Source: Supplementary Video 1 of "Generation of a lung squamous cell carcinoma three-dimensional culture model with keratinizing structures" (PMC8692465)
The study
The authors grow human lung squamous cell carcinoma cell lines, established from patient-derived xenografts, as three-dimensional colonies ("cancer organoids") in extracellular matrix gels. They examine how growth and differentiation are arranged within the colonies and how the matrix and Notch signalling affect this.

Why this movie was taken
It is part of the basic description of colonies started from small multicellular spheres (about 30–40 cells). PLR327F-LD41-Fucci cells carry two cell-cycle probes: Fucci-S/G2/M Green (green, cells in S, G2 or M phase) and Fucci-G1 Orange (orange-red, cells in G1 phase); yellow is where both signals overlap. Spheres were embedded in a 1:1 mixture of Matrigel and collagen I, in medium without added serum or growth factors; no inhibitor treatment is described for this imaging. Single panel, confocal fluorescence overlay; whether it is one plane or a projection is not stated. Imaged every 8 h from Day 0 to Day 14; no clock is printed. Scale bar 200 µm.

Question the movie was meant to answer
How are cells in the different cell-cycle phases distributed within a colony, and does this distribution change over time in culture?

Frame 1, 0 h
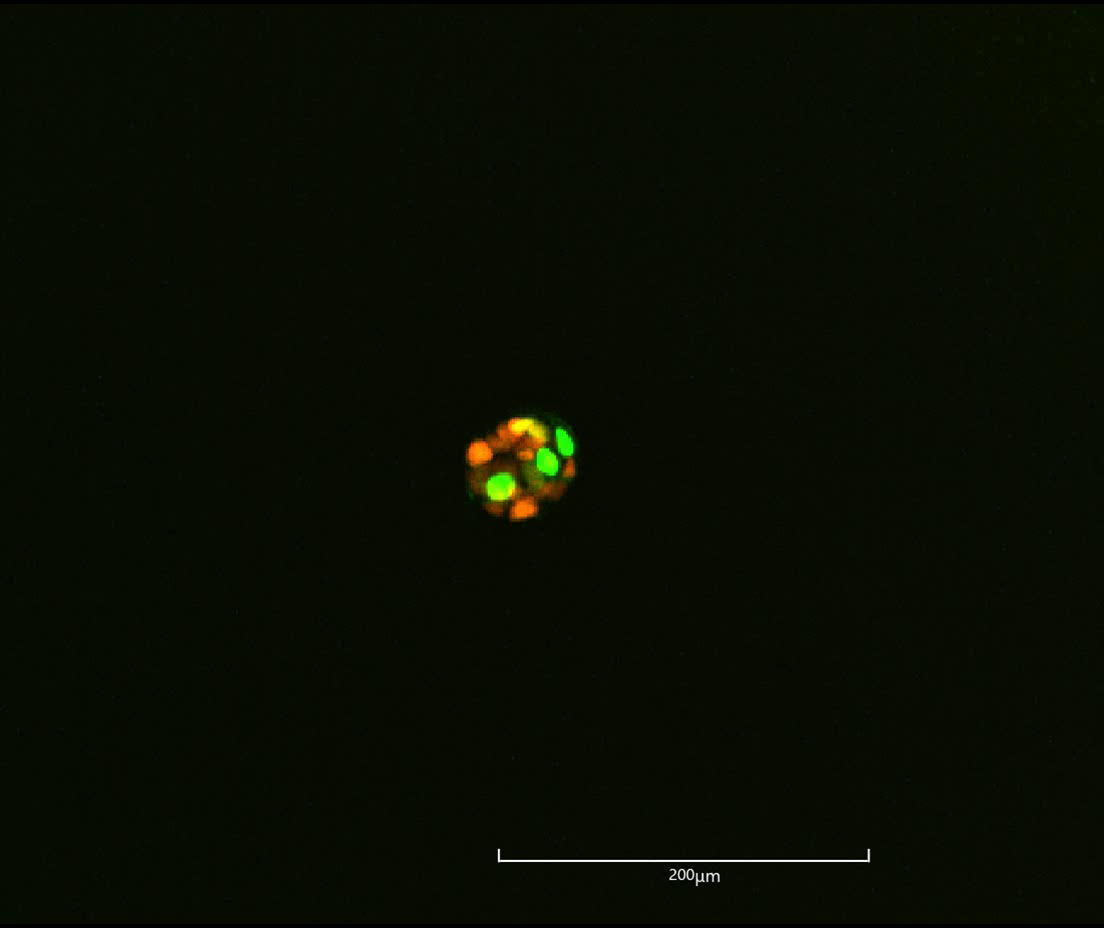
The colony is a small ball of human lung squamous carcinoma cells, about 60 µm across, newly embedded in a Matrigel–collagen I gel. Its nuclei report their own cycle position. The G1 probe builds up until the cell commits to DNA replication, when it is degraded. The S/G2/M probe then accumulates and is destroyed around the end of mitosis. Both coexist briefly at the G1/S transition, although overlapping nuclei could also mix the signals.

In stratified squamous epithelium, basal cells touching matrix divide, while cells that leave it stop cycling and differentiate, partly through Notch signalling. The experiment asks whether tumour cells keep some of that order when matrix surrounds them and no serum or growth factors are added, so that growth must rely on their own signals and those of the gel.

At the start, the sphere is cycling asynchronously. Three nuclei carry strong S/G2/M probe, one at the rim and two further in, among a majority with G1 probe of varied brightness, and a pair at the edge carries both. With so few cells, nearly all lie close to matrix, and I see no clear zoning. Dim or dark areas may hold cells that are out of focus or have little probe, such as those just after division.

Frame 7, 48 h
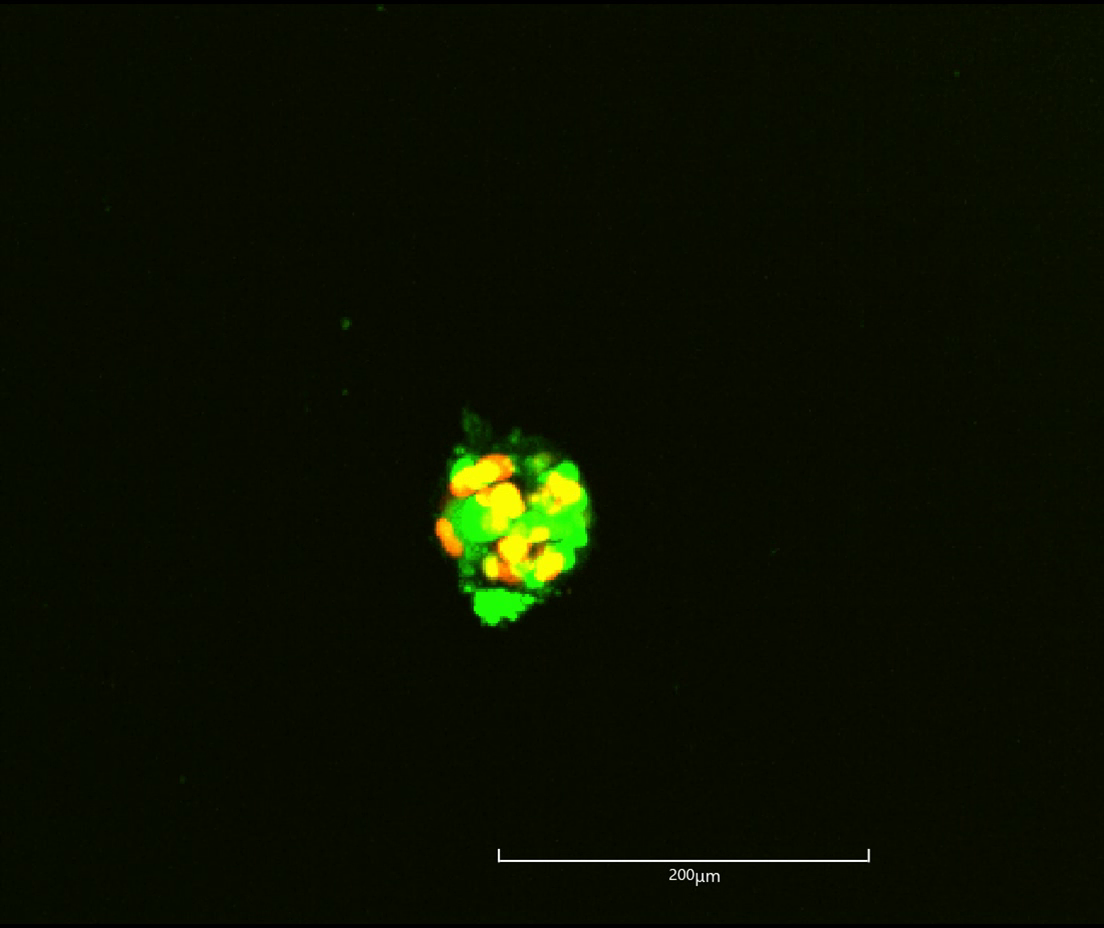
The sphere has moved from mostly G1 into active cycling, and its main body has widened from about 60 to 85 µm, most of it in the first day. Dual-probe nuclei came first, at 8 h; nuclei with S/G2/M probe alone then spread from about 3% of the labelled area to nearly 30% by 24 h while G1-only nuclei almost vanished. Matrix contact and the cells' own signals may have released a partly shared wave of S-phase entry, although both probes brightened together at 8 h, so focus or exposure could exaggerate its start. A few G1-only nuclei return by 40 h, as division would produce, but I cannot resolve mitoses at 8 h intervals.

Dual-probe signal has persisted since 8 h, too long for one brief, shared G1/S passage; staggered entry, slow G1-probe loss, or nuclei stacked in depth with saturated signal could explain it.

Clear zoning is still absent: S/G2/M cells lie at the rim and inside, and the few G1-only nuclei are mainly peripheral.

Between 40 and 48 h, an irregular S/G2/M-positive mass appeared at the colony edge, at the pole where an unusually large S/G2/M body enclosing dual-probe signal lay at 40 h. It may be an outgrowing bud, or a shed or dying cell; later persistence would favour outgrowth.

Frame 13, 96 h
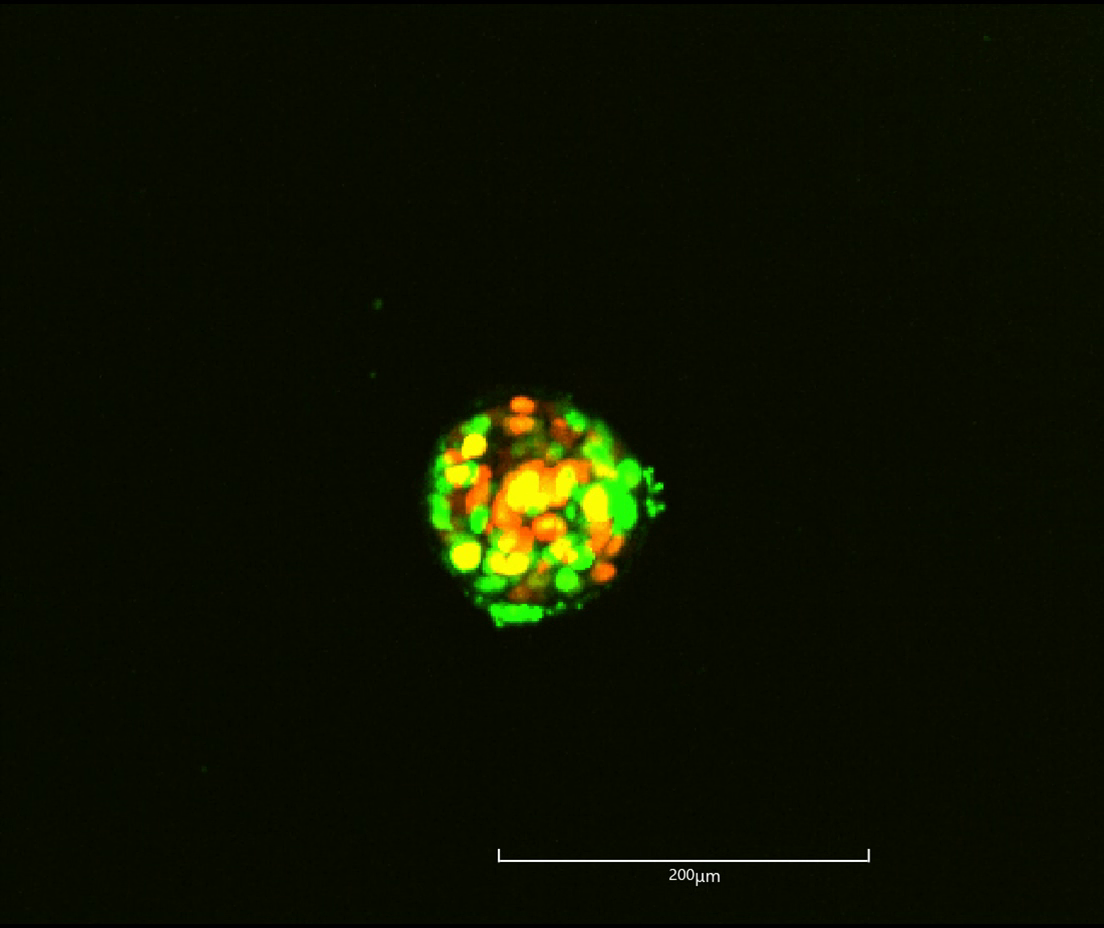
The colony keeps proliferating and begins to sort by cycle state. Its main body widens steadily from about 85 to 115 µm, roughly 2.5-fold in volume if spherical, and contains more, smaller nuclei. S/G2/M probe fell at 56 h and smaller nuclei were more numerous at 64 h, consistent with cells dividing, though a focus shift could contribute.

From about 72 h, most nuclei with S/G2/M probe alone lie in the outer layer, while G1-probe and dual-probe nuclei cluster centrally. Matrix contact probably sustains cycling outside while inner cells linger in G1, but the rim still holds G1 cells, so the zoning is partial. The central dual-probe cluster persists for many hours, suggesting stacked nuclei, slow probe turnover or stalled cells rather than a brief G1/S passage.

The edge mass persisted but flattened without growing, so persistence alone was a poor test; shed or dying cells now seem likelier than a bud. New fragments beside the opposite flank may be similar.

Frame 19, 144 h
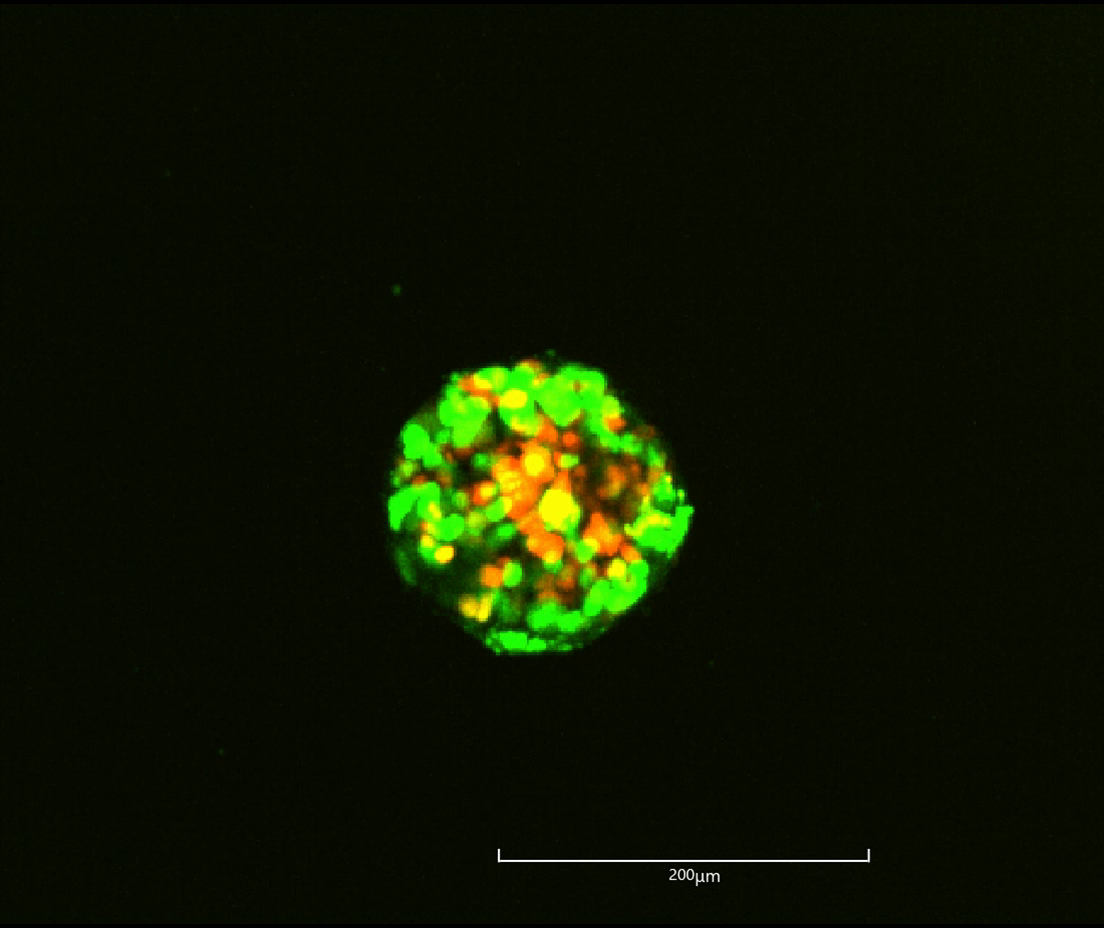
The colony now divides mainly at its outer layer, and the zoning that was tentative at 96 h has become clearer. Its diameter rises at a nearly constant rate from about 115 to 160 µm, roughly 2.7-fold in volume if spherical. Steady radial growth is what a proliferating rim would produce, although it doesn't prove that inner cells have stopped.

From 104 h onward, S/G2/M nuclei crowd the rim while G1 nuclei gather centrally, with scattered exceptions in both zones. Matrix adhesion and better nutrient access could both favour cycling outside; these frames can't separate them, nor show whether core cells differentiate. Depth-dependent light loss could exaggerate the G1 core.

The dual-probe cluster lasts until 136 h, then shrinks at 144 h, when dark gaps also widen. Cells may have resolved their cycle state, lost probe or left focus.

The flank fragments vanish by 104 h, while the edge mass stays small as the colony expands, again favouring shed or dying cells.

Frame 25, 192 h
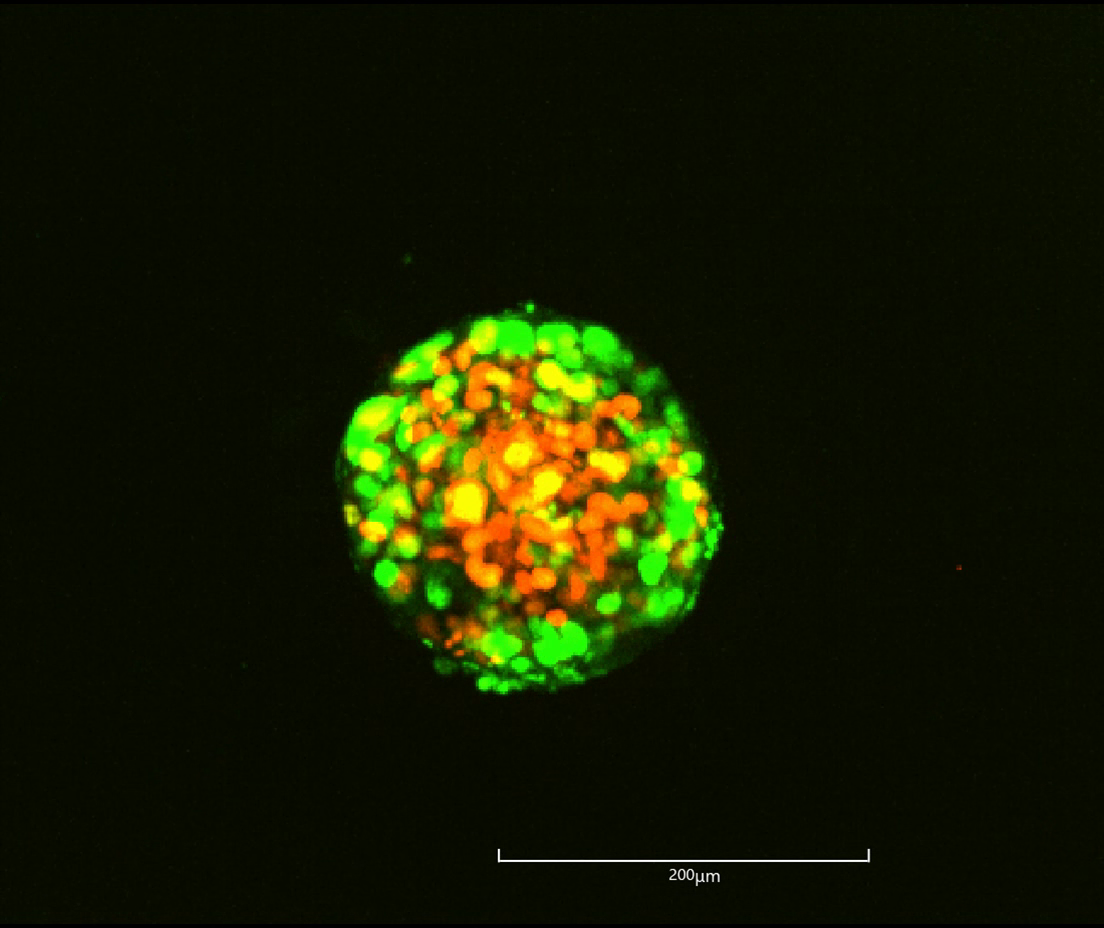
The colony keeps expanding from a cycling outer layer while its G1 interior enlarges. Diameter rises steadily from about 160 to 205 µm, the same gain per two days as before, but volume now only about doubles (earlier 2.7-fold), as expected if growth comes mainly from the surface rather than from all cells equally.

S/G2/M nuclei still form a shell only a few cells thick, though G1 and dual-probe nuclei interrupt it. G1 nuclei now fill a wider, more continuous core. Daughters left behind the advancing rim probably lose matrix contact and linger in G1, but I cannot trace lineages. The core shows no obvious dead centre, so severe nutrient starvation seems unlikely, though milder limitation could contribute.

The central dual-probe cluster's shrinkage at 144 h was not lasting: it was prominent again at 168 h. One unusually large dual-probe body persists from 160 h, perhaps a stalled or polyploid cell, or overlapping nuclei. Surface specks are carried outward, favouring shed debris.

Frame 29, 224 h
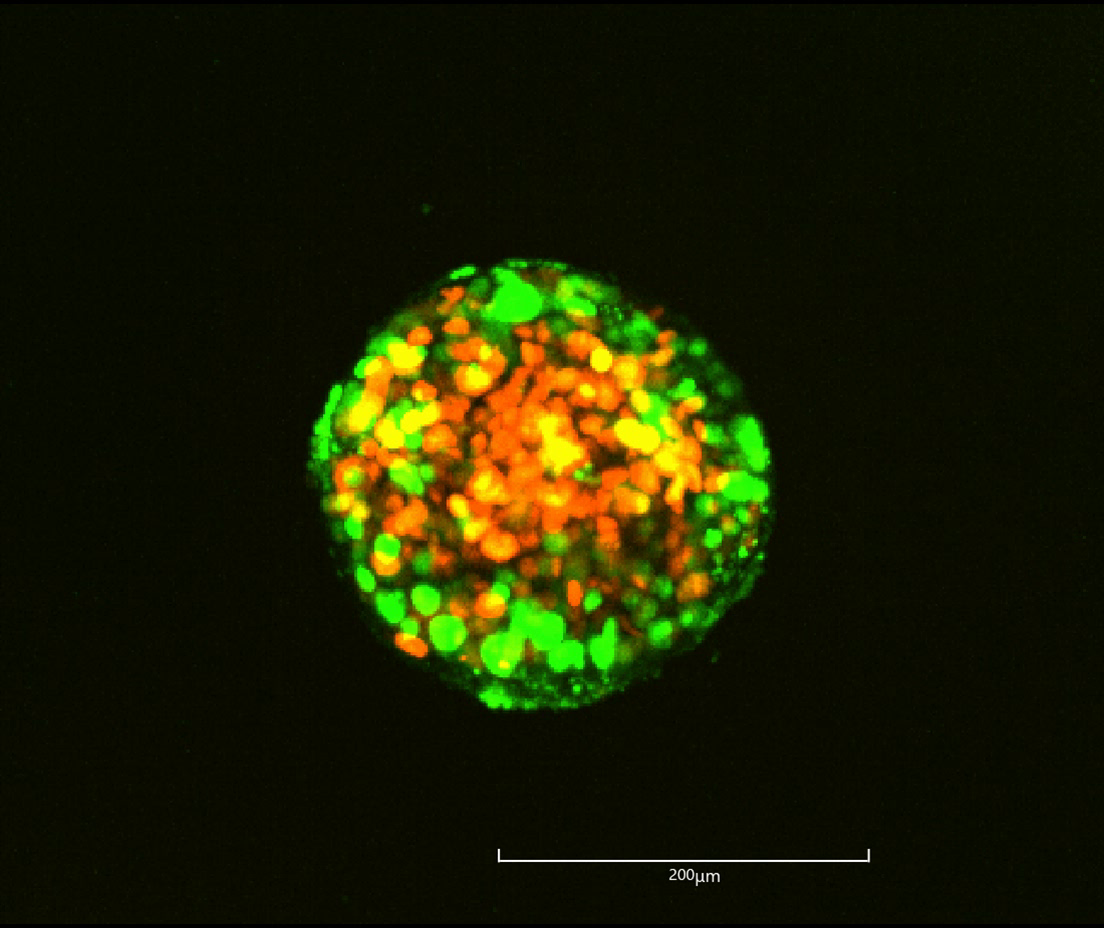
The colony keeps growing from a cycling outer layer, while its G1 compartment spreads into a broad, almost continuous interior. Diameter rises from about 208 to 245 µm in 32 h, at least matching the earlier pace. Recognisable core nuclei spread apart by only about 5% while the colony widens by 18%, so most of the added volume lies outside them, as expected if few core cells divide.

S/G2/M nuclei still line the rim, but G1 and dual-probe nuclei break it up and a few S/G2/M cells remain inside. The layer has not thickened with the colony, as expected if cells leaving the surface slow or stop in G1.

The large dual-probe body from 160 h is now mainly G1-probe positive, having faded since 200 h, so permanent stalling in a dual state looks less likely; mitotic exit, probe loss or defocus could explain it. Another dual-probe body beyond the core persists from 200 h, so prolonged dual signal continues.

Specks in the gel on several sides all shift the same way, one of them toward the colony, so the gel is moving as a whole rather than being pushed aside by the growing mass.

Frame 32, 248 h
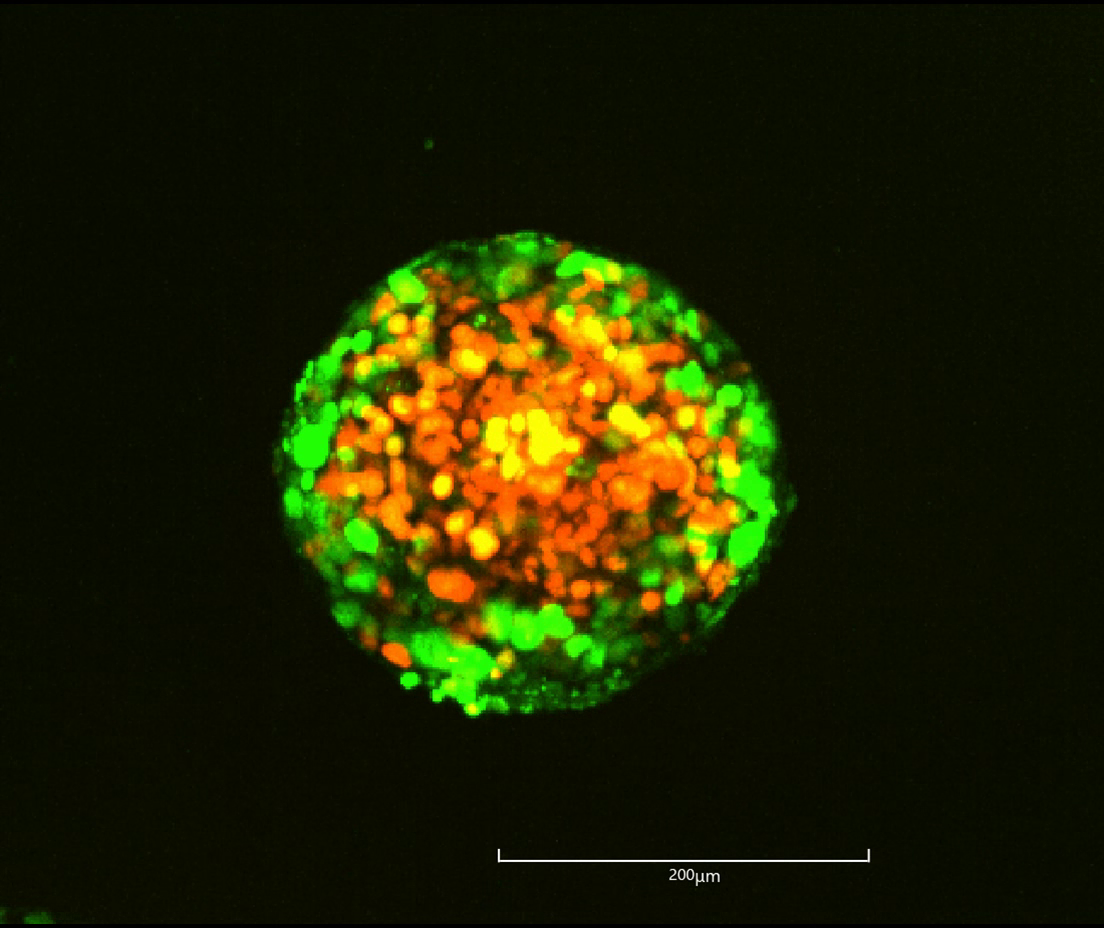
The colony keeps growing from its cycling outer layer while the G1 interior widens. Mean diameter rises from about 245 to 267 µm in 24 h, matching the earlier pace.

S/G2/M cells still form a thin, broken shell, but the bright patches change. One at the top of the colony dims by 248 h while another brightens on a flank, as expected if rim cells cycle asynchronously, though focus could contribute. A G1 nucleus at the lower rim seems to stay G1 from 224 to 248 h, suggesting that a position near the matrix does not guarantee rapid cycling.

At the lower pole, a large S/G2/M-positive mass at 240 h breaks up by 248 h, and small, round, strongly S/G2/M-positive bodies now protrude at the edge beside it. They are probably shed or dying cells or fragments, although division and dispersal of the mass could contribute.

The central dual-probe cluster also persists, with further bodies brightening beside it by 248 h. Stalled cells or stacked nuclei explain this better than one brief G1/S passage.

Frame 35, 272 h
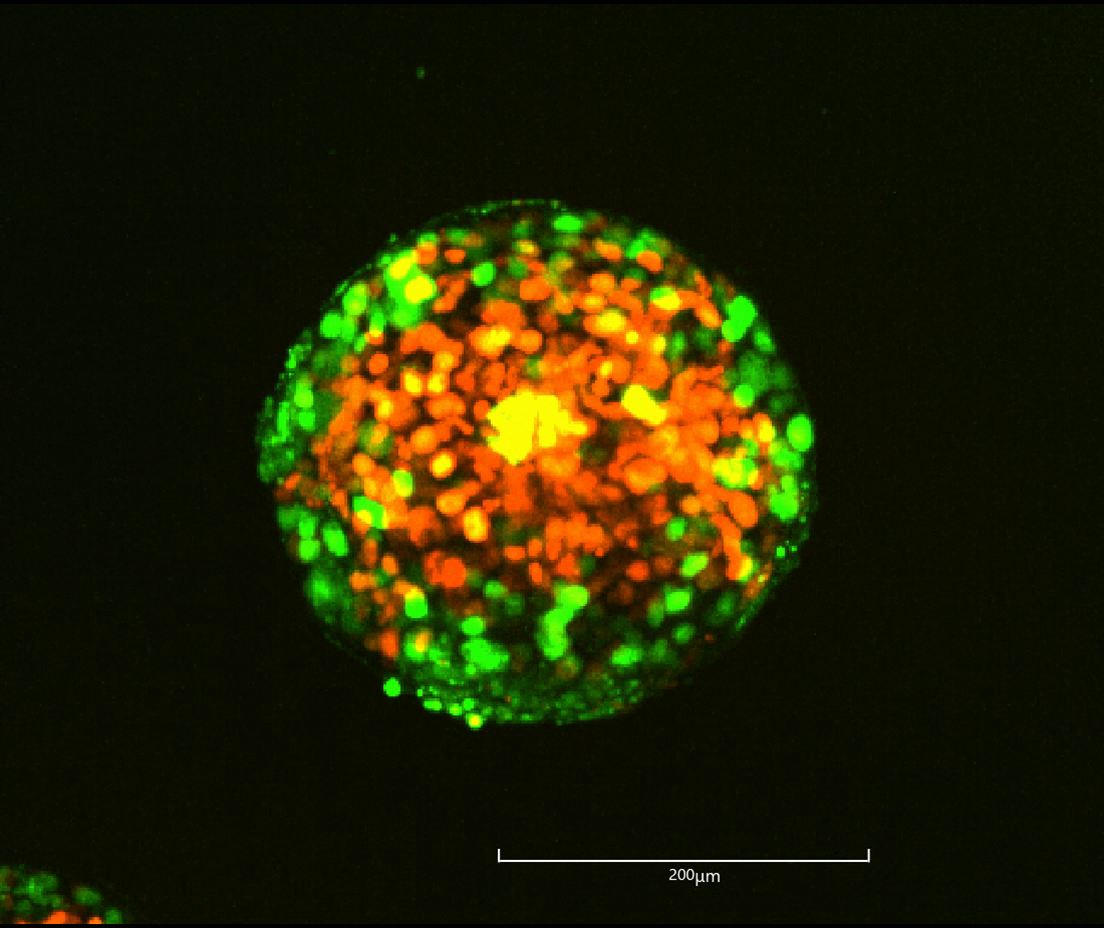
The colony still grows by adding G1 cells inside a cycling surface, but that surface is beginning to lose S/G2/M cells. Its mean diameter rises from about 267 to 292 µm in 24 h, adding about 30% in volume if spherical, with no sign of slowing. Cells with S/G2/M probe alone nevertheless fall from about 39% to 28% of the outer 25 µm.

Several large bright patches on the flanks and lower rim give way to separate nuclei, while one on the upper flank brightens by 264 h and then includes dual-probe bodies. This mixture fits asynchronous cycling, though the net loss suggests that more rim cells are leaving S/G2/M than entering it; focus could contribute. The round bodies at the lower pole stay at the edge, outside the nuclear layer, favouring shed material.

Part of a neighbouring colony enters view with S/G2/M nuclei outside and G1 nuclei within, suggesting that the zoning isn't peculiar to this colony.

The central dual-probe bodies brighten and merge into a nearly continuous mass, while their neighbour persists. Probe accumulation in stalled cells is possible, but signal saturation or surface S/G2/M cells overlying G1 cells could look similar.

